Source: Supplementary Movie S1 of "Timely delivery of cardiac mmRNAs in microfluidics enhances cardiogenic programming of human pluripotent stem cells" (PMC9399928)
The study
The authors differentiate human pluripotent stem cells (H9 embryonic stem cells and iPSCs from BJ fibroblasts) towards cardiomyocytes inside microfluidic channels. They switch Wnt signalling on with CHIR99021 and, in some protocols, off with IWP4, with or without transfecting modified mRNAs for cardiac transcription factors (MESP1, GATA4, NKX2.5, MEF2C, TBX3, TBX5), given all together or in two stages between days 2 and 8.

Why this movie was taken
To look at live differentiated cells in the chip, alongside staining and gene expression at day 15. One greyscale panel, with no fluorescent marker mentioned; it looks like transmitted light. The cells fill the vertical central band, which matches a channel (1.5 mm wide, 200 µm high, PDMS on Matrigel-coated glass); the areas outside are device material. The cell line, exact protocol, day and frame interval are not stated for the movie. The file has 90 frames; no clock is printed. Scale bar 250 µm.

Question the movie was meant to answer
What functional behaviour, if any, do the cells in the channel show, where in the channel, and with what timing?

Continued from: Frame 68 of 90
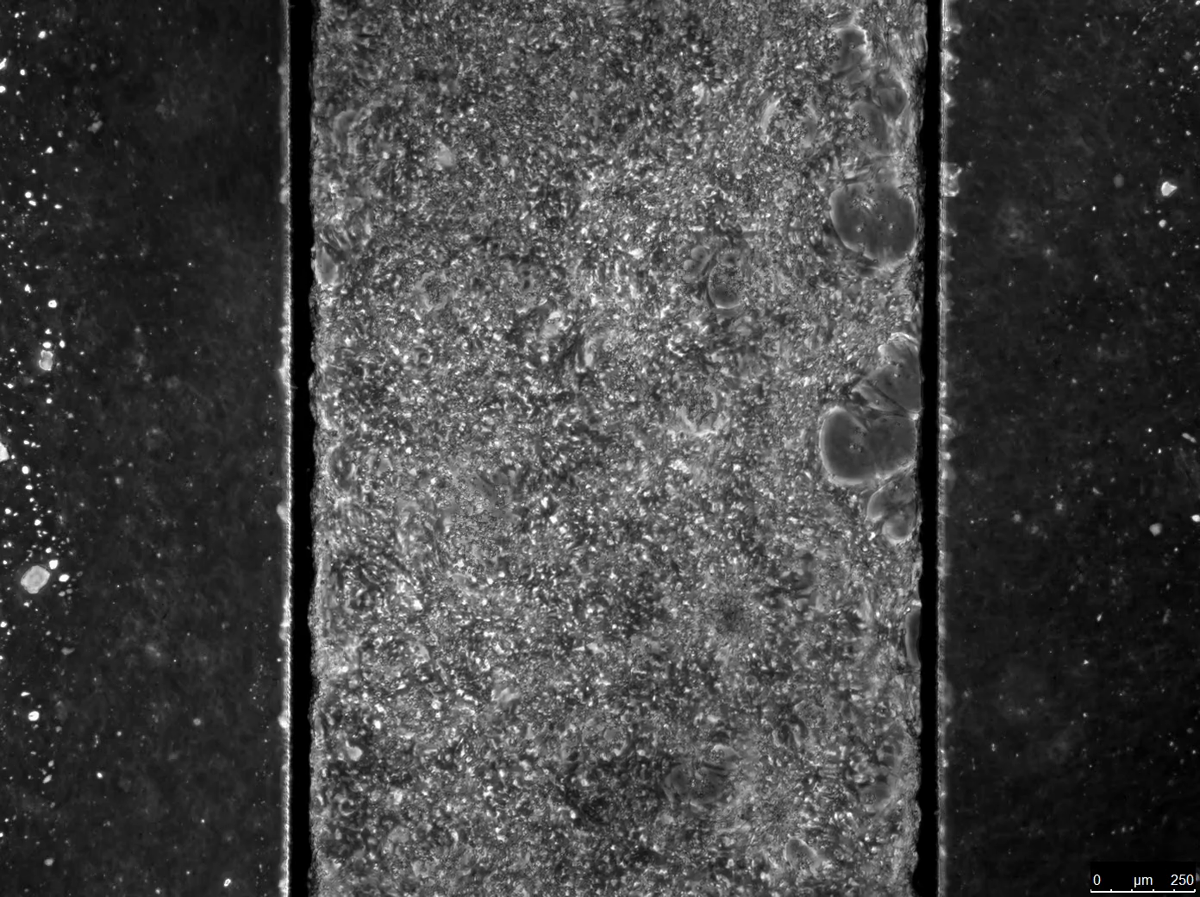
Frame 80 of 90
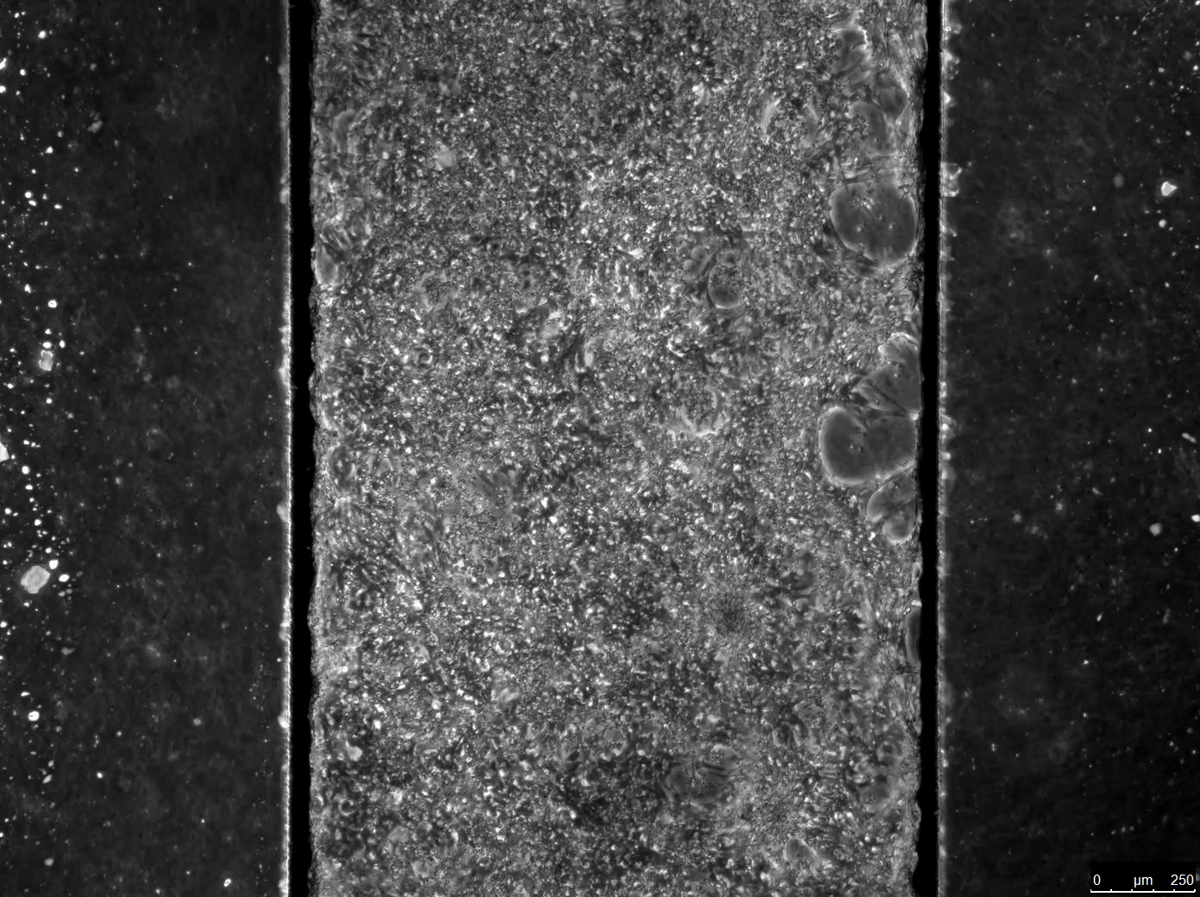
The tissue settles, pauses and beats again within this interval. The recoil reaches the far end at frame 69 and the sheet is nearly still at frames 71–72. A new wave enters from the cyst-free end at frames 73–74, passes mid-channel and the lower cyst at 75–76 and the upper cyst at 77. Recoil starts at the cyst-free end at frame 78, and by frame 80 it has passed mid-channel and reached the tissue near the upper cyst.

This is a normal-sized beat, with mid-channel displaced by about 4 µm and the lower cyst's inner rim pushed about 3 µm wallward at frame 76 before reversing. The interval since the last onset is again about 11–12 frames. Cardiomyocytes along the channel are therefore probably being captured by every impulse, with no sign of blocked conduction or of a beat confined to one patch.

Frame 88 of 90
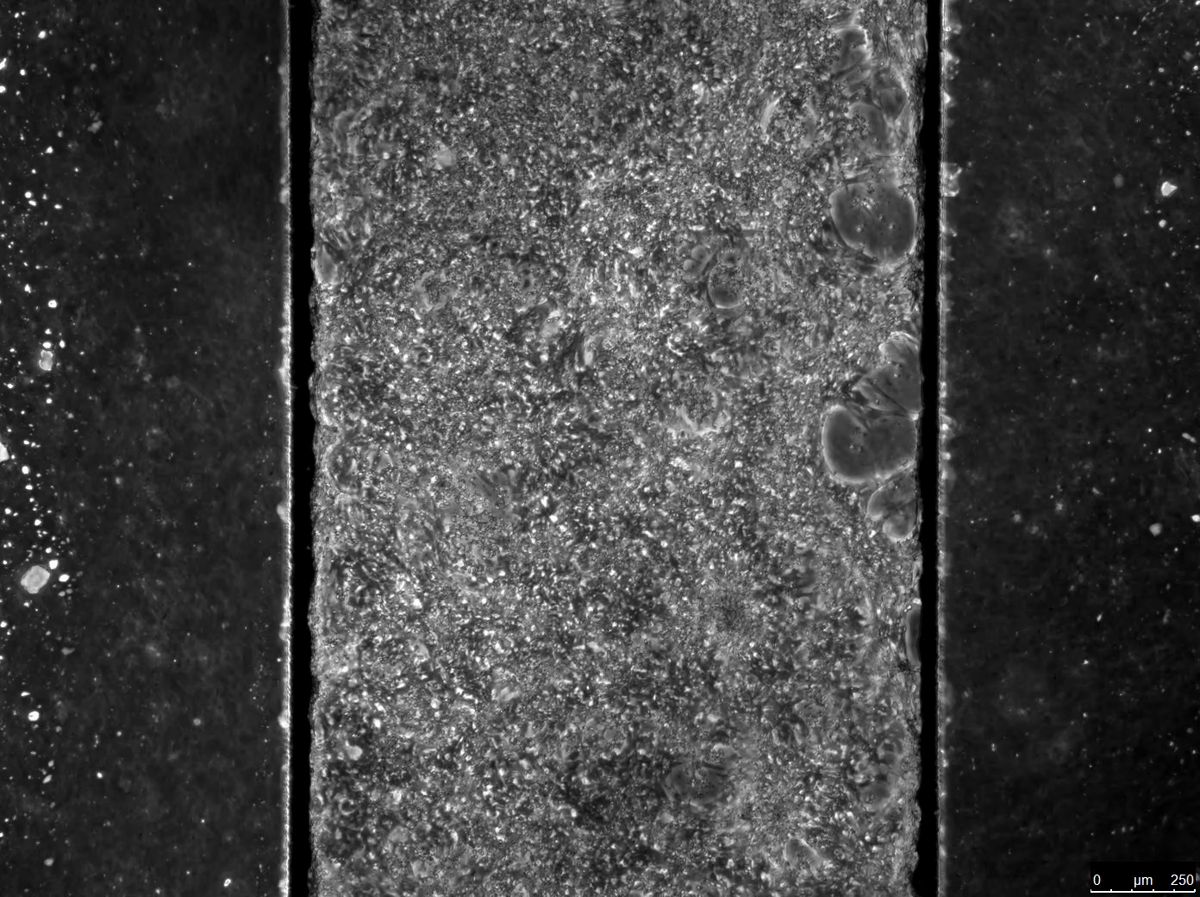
One relaxation ends and the next beat begins. The recoil reaches the far end at frame 81, and movement dies away so that the sheet is still at about frames 83–85. A new wave then enters from the cyst-free end at frames 85–86 and reaches mid-channel and the lower cyst by frame 88, displacing the sheet by about 4 µm towards the upper-cyst end. The tissue around the upper cyst has barely started to move, and the channel walls stay fixed.

The pause is slightly longer than before, so this onset follows the last by about 12–13 frames. A variation of about one frame in the cycle is within what spontaneous pacemaker drift, or coarse frame timing, could give. The route, direction and size are unchanged, so the same coupled cells are probably responding to the same source.

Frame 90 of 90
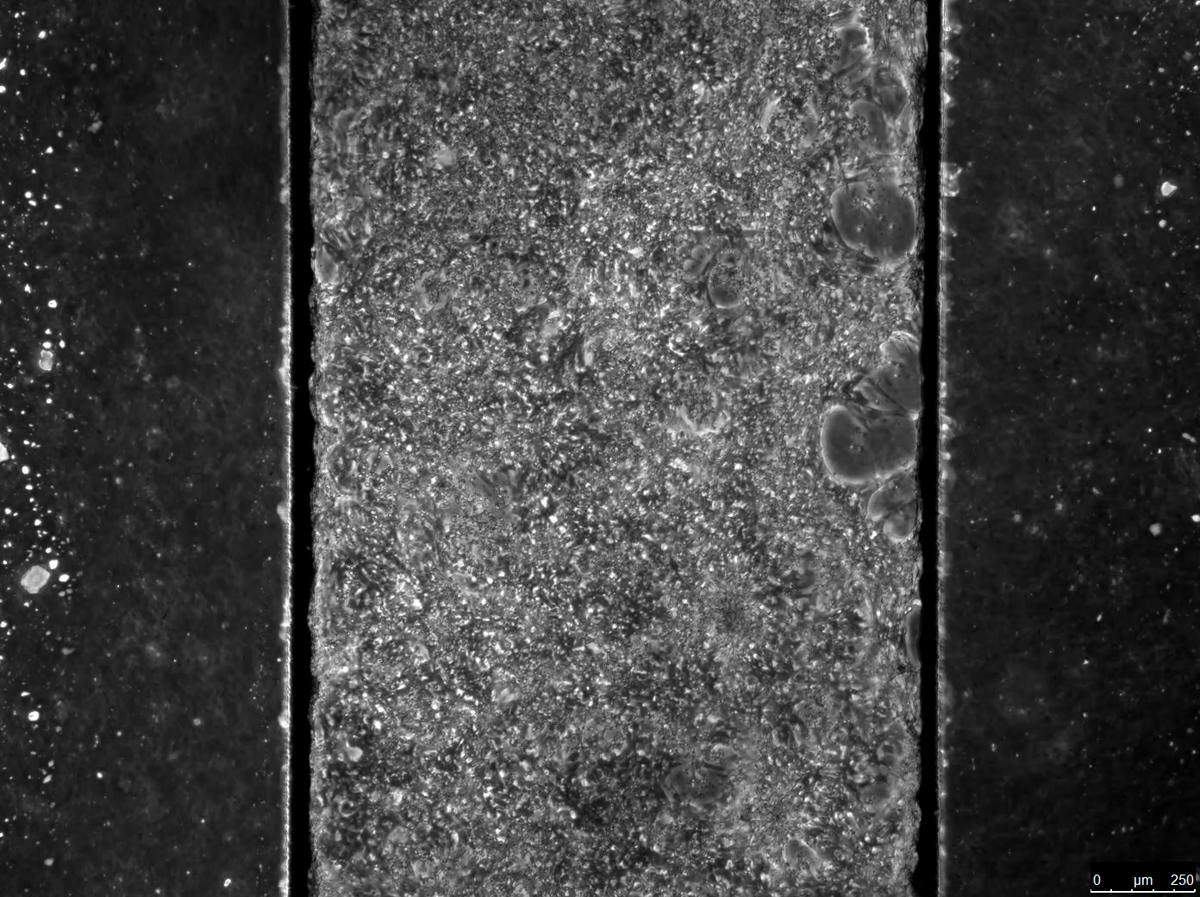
The movie ends in the middle of a beat. Between frames 88 and 90 the onset sweeps on from mid-channel to the tissue around and beyond the upper cyst, which shifts by about 4 µm. At frame 90 the cyst-free end has already begun to recoil. The rest of the recoil falls outside the recording.

This final wave follows the same route and timing as those before it, so the sheet is still beating regularly when the recording stops. Spontaneous, repeated waves from one end of a continuous sheet are strong functional evidence for electrically coupled cardiomyocytes, driven from a site beyond the cyst-free end. Pacemaker identity, calcium release and gap-junction coupling are inferred rather than seen, and without a frame interval the rhythm can be given only as about one beat every 12 frames.

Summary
The cells form a confluent, uneven, probably multilayered sheet spanning the channel, with thin-walled, probably fluid-filled cysts along one wall. The sheet beats: mechanical waves cross it lengthwise again and again, from the cyst-free end of the field, past the lower cyst, to the tissue beyond the upper cyst.

The tissue holds still in frames 1–4, then a single wave crosses it in frames 5–8. Seven further beats start at the cyst-free end, peaking there near frames 16, 27, 39, 51, 63, 74 and 86–87. In each, a patch shifts about 2–6 µm towards the upper-cyst end, stays altered for about three frames, then shifts back past its quiet position and settles. The last beat is cut off by the end of the movie. Each patch returns to within about 1–2 µm of the same quiet position, and the channel walls stay fixed, so these are small, reversible strains in a stable tissue.

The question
The movie answers this well. The behaviour is spontaneous, rhythmic beating, most likely of electrically coupled cardiomyocytes. It involves the full width and length of the visible channel, not just the tissue beside the cysts. The front is nearly straight across the channel, slightly ahead in mid-channel, and crosses the 2.1 mm field in about 3–5 frames, mostly at about 600 µm per frame.

Timing is regular: onsets come about 10.5–12.5 frames apart, averaging nearly 12, with no missed beat. Good frames to compare are 27, 29 and 31 for the onset moving along the channel, and 30, 32 and 34 for the recoil. No rate in seconds can be given without a frame interval. The constant route suggests one driving site beyond the cyst-free end. Cell identity, calcium and electrical coupling are not shown.

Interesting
1. The sheet may open in mid-beat. The fine texture in frames 1–5, especially around the cysts, matches the brief altered phase of later beats better than the quiet phase, and the wave at frames 5–8 moves tissue in the direction of later recoils. The cells may have been held contracted for longer than in later beats, or the start of the recording may be distorted. Confidence is moderate. A longer recording with its frame timing would settle it.

2. Which half of the cycle is active shortening is not certain. A short altered phase with slow settling suggests contraction, yet tissue within it is on average up to about 1% longer, and tissue just ahead of the front is slightly compressed. That could mean the quiet phase is the more contracted one, or that lifting and stretching by neighbours distort the in-plane view. On rigid surfaces, hiPSC-cardiomyocyte monolayers are known to give multiphasic local contractions (PMC9299844). Confidence is low. Calcium imaging with motion tracking, and blebbistatin, would test this.

3. The wave is slow. It covers only about 7 mm in the time of one beat, whatever the frame interval. Reported conduction in human embryonic stem cell-derived cardiomyocytes was about 35 mm/s at day 18, rising later to 120 mm/s (PMC5339708); at 35 mm/s this sheet would have to beat about five times a second. Immature coupling, low excitability or non-muscle cells could slow it. Confidence is moderate, since too low a frame rate could disguise the true speed. The first full wave was slower, about 430 µm per frame, and larger. Voltage mapping with gap-junction block would test coupling.

